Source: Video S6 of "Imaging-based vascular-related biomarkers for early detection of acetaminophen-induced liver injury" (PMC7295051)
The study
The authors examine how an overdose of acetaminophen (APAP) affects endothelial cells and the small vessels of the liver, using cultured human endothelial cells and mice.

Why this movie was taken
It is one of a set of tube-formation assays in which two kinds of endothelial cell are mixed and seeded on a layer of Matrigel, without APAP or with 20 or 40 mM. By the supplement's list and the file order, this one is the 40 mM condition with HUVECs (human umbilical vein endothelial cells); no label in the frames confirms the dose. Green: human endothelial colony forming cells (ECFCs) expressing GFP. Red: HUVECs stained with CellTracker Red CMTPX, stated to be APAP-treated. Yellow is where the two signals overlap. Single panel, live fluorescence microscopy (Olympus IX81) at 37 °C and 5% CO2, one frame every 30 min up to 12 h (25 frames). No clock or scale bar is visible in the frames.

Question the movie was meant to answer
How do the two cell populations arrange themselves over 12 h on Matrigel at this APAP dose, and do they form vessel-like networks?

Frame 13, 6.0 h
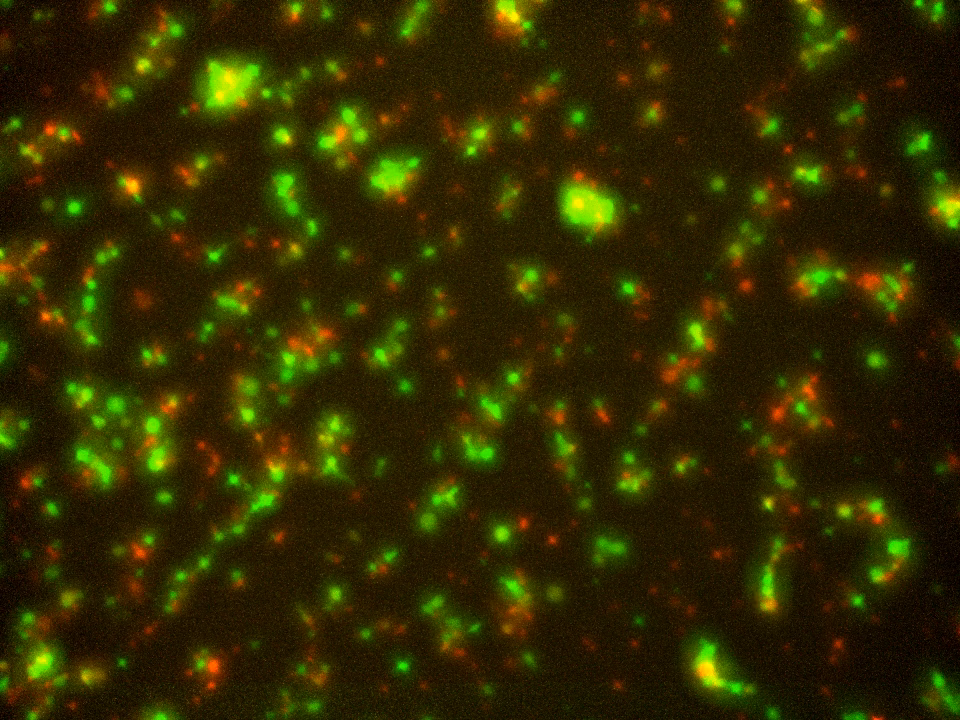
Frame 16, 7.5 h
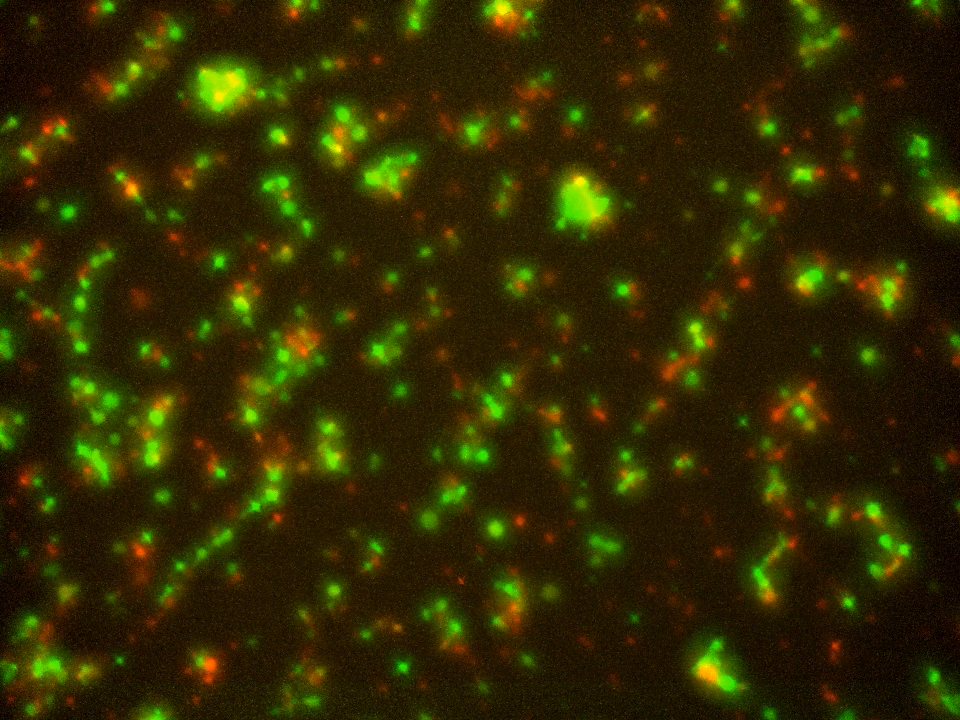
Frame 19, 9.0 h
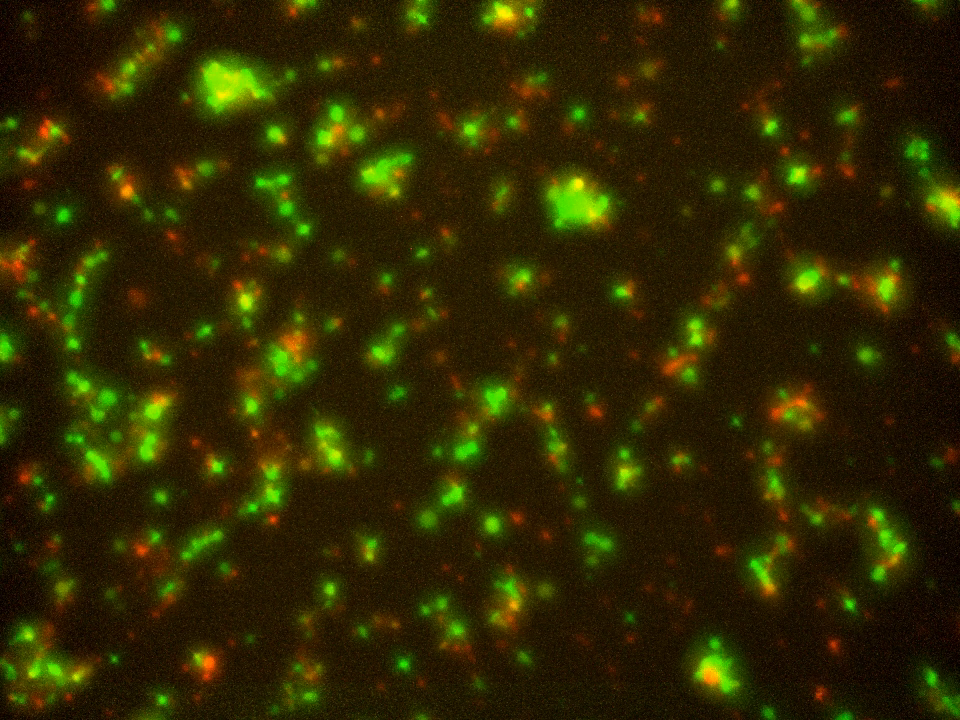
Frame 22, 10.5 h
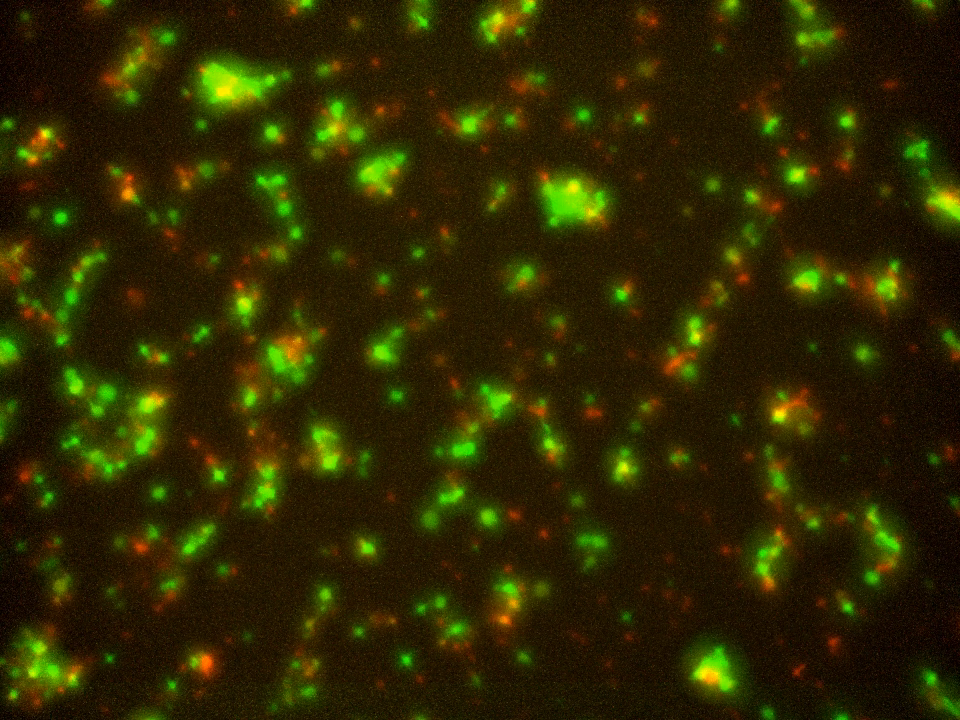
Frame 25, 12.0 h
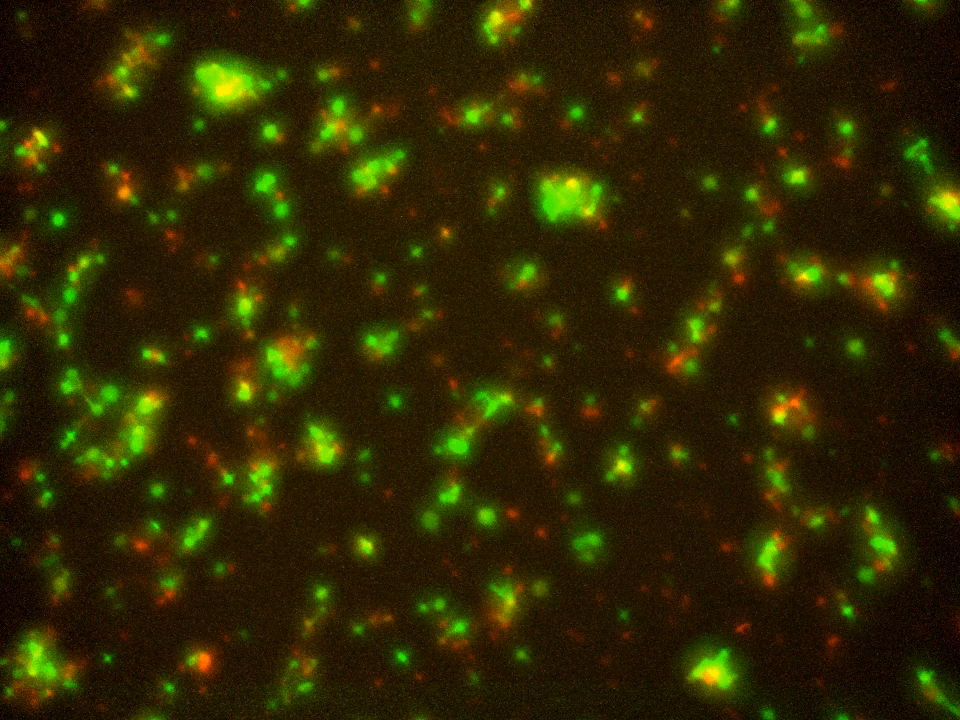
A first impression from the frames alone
A long relay file forms late, with HUVECs occupying gaps between ECFC-rich nodes. Frames: over roughly 9-12 h an ECFC bead chain, a short curved row of HUVECs, a mixed clump, more small HUVECs, another mixed clump and a lower ECFC node come to lie along one curving, interrupted path. It spans a large part of the field height. Inference: HUVECs might be settling in the gaps as connectors or as residues of stretched links, which differs from the notes' picture of isolated clumps with HUVECs mainly at edges. Continuity is not established, because several elements are separate spots.

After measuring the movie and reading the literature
Late cell file seen; HUVEC connectors unproven
By 12 hours one set of cells and clumps lies along an interrupted line, but red HUVECs occupied only 18 of 154 gaps between green groups across the field, which is what chance gives, so there is no good evidence that they act as connectors.

Contact between the cells, which the connector idea needs, cannot be tested in this movie. The tests that can be run do not support it.

The first reader saw an ECFC chain, a row of HUVECs, two mixed clumps, more HUVECs and an ECFC node along one interrupted path. The parts are there, in that order, over about 355 pixels. Between 6 and 12 h, three of six gaps fill clearly (for example 6 to 32 between the red row and the first clump), one fills modestly, one hardly changes and one loses signal, 35 to 18. With a strict threshold the file stays in four or five pieces; with a loose one it joins, as early as frame 15 or lastingly from frame 21, depending on tolerance. "Interrupted file" is right; continuity and a sharp late onset are not shown.

Is it unusual? When objects were redropped at random, groupings as long as the file's component arose in 0, 10, 2 and 8 of 60 runs at four settings. At the two low settings the component includes neighbours outside the file. Some excess order is possible but not robust.

Do HUVECs prefer gaps? At 12 h, 18 of 154 gaps held a red spot (11.7%), against 10.9% for rotated gaps and 10.7% for redrawn reds; the five other frames tested were also null. The same test does detect an excess in another movie with visible red links: 38.7% of 106 gaps against 21-24%. Shuffling colours gave 12 red among 19 gap spots at 12 h, 10.5 expected. Two other frames leaned red (p = 0.057 and 0.072), but that test had no positive case in any movie. A small effect is not excluded.

Where did the reds come from? Of nine file spots, five track to 0 h with net moves of 13-38 pixels and four only part way. Across the field the median is 26 pixels, so file spots were not recruited from unusually far. One mixed clump fused with a neighbour at about 7-8 h and separated again, leaving red haze: one local residue, across the file rather than along it.

My reading, inferred, is ordinary incomplete cord formation, with nearby HUVECs left between clumps. The paper says only that 40 mM cells formed no pseudovessels, and plots network counts without cell type; its 12 h panel looks like 6-7 h by eye. The nearest paper opened shows force-driven assembly of HUVECs on Matrigel. What remains new is one file in one field, without a supported mechanism.

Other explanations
1. HUVECs as active connectors, about 8%. For: the one small row between chain and first clump closes on both sides; relabelling leans red at frames 13 and 22. Against: 18 of 154 gaps, at chance; relabelling null at frames 19 and 25; 1 of 6 gaps opens and 1 stays near background. Contact was not tested and cannot be here.
2. Residues of stretched links, about 12% for the file as a whole, more plausible locally. For: one event seen, the second mixed clump fused with the larger clump to its upper right at frames 15-17 and separated by 18-19, leaving red haze. Against: that link ran across the file, and it is 1 event.
3. Eye-picked alignment plus blur alone, about 5%, though it contributes. For: extent reached in 10/60 and 8/60 redrops at two settings. Against: 0/60 and 2/60 at the others, and 3 gaps measurably closing.

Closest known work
Nearest: PMC6327038 (passages opened). HUVEC networks on Matrigel and fibres assemble through cell forces and matrix recruitment; contractility inhibitors leave cells mostly individual; aligned fibres can span up to 300 microns between cells. Same: HUVECs on Matrigel, alignment over distance, failed networks. Differs: one cell type, no APAP, no two-colour gaps.
PMC7295051 (source, opened): same movie; network failure at 40 mM, no cell-type arrangement.
PMC9600603 (passages opened): HUVEC tube formation on Matrigel; nothing on mixed ECFC/HUVEC gaps in the passages read.
PMC7226818 (search result only, not opened): compares ECFC and HUVEC, tube assay included.
Five searches gave no report of HUVECs filling gaps between ECFC nodes. What is left as new is only one interrupted file in one field, with no supported mechanism.

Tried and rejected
Random placement of the hand-drawn path: tiny p values, but circular, since the path was drawn through bright objects. Random redrop with other settings: the largest component was beyond the null's 95th percentile only at 10 px tolerance at frame 25 (452 vs 398), not at 14, 18 or 24 px. Random relabelling is now run, but no movie tested gave a positive, so its null has no positive control; gap counts are small (5-35 spots). Occupancy excludes HUVECs inside mixed clumps or under green halo, and its rotation difference interval at frame 25 is -4 to +6 points, so a small effect is not excluded. Tracks are automatic nearest-neighbour links; overlays at 8 frames look plausible but crowded early frames are uncertain. An import-only call returned nothing. My first draft said four of nine spots tracked to 0 h; it is five. VE-cadherin contact cannot be tested.

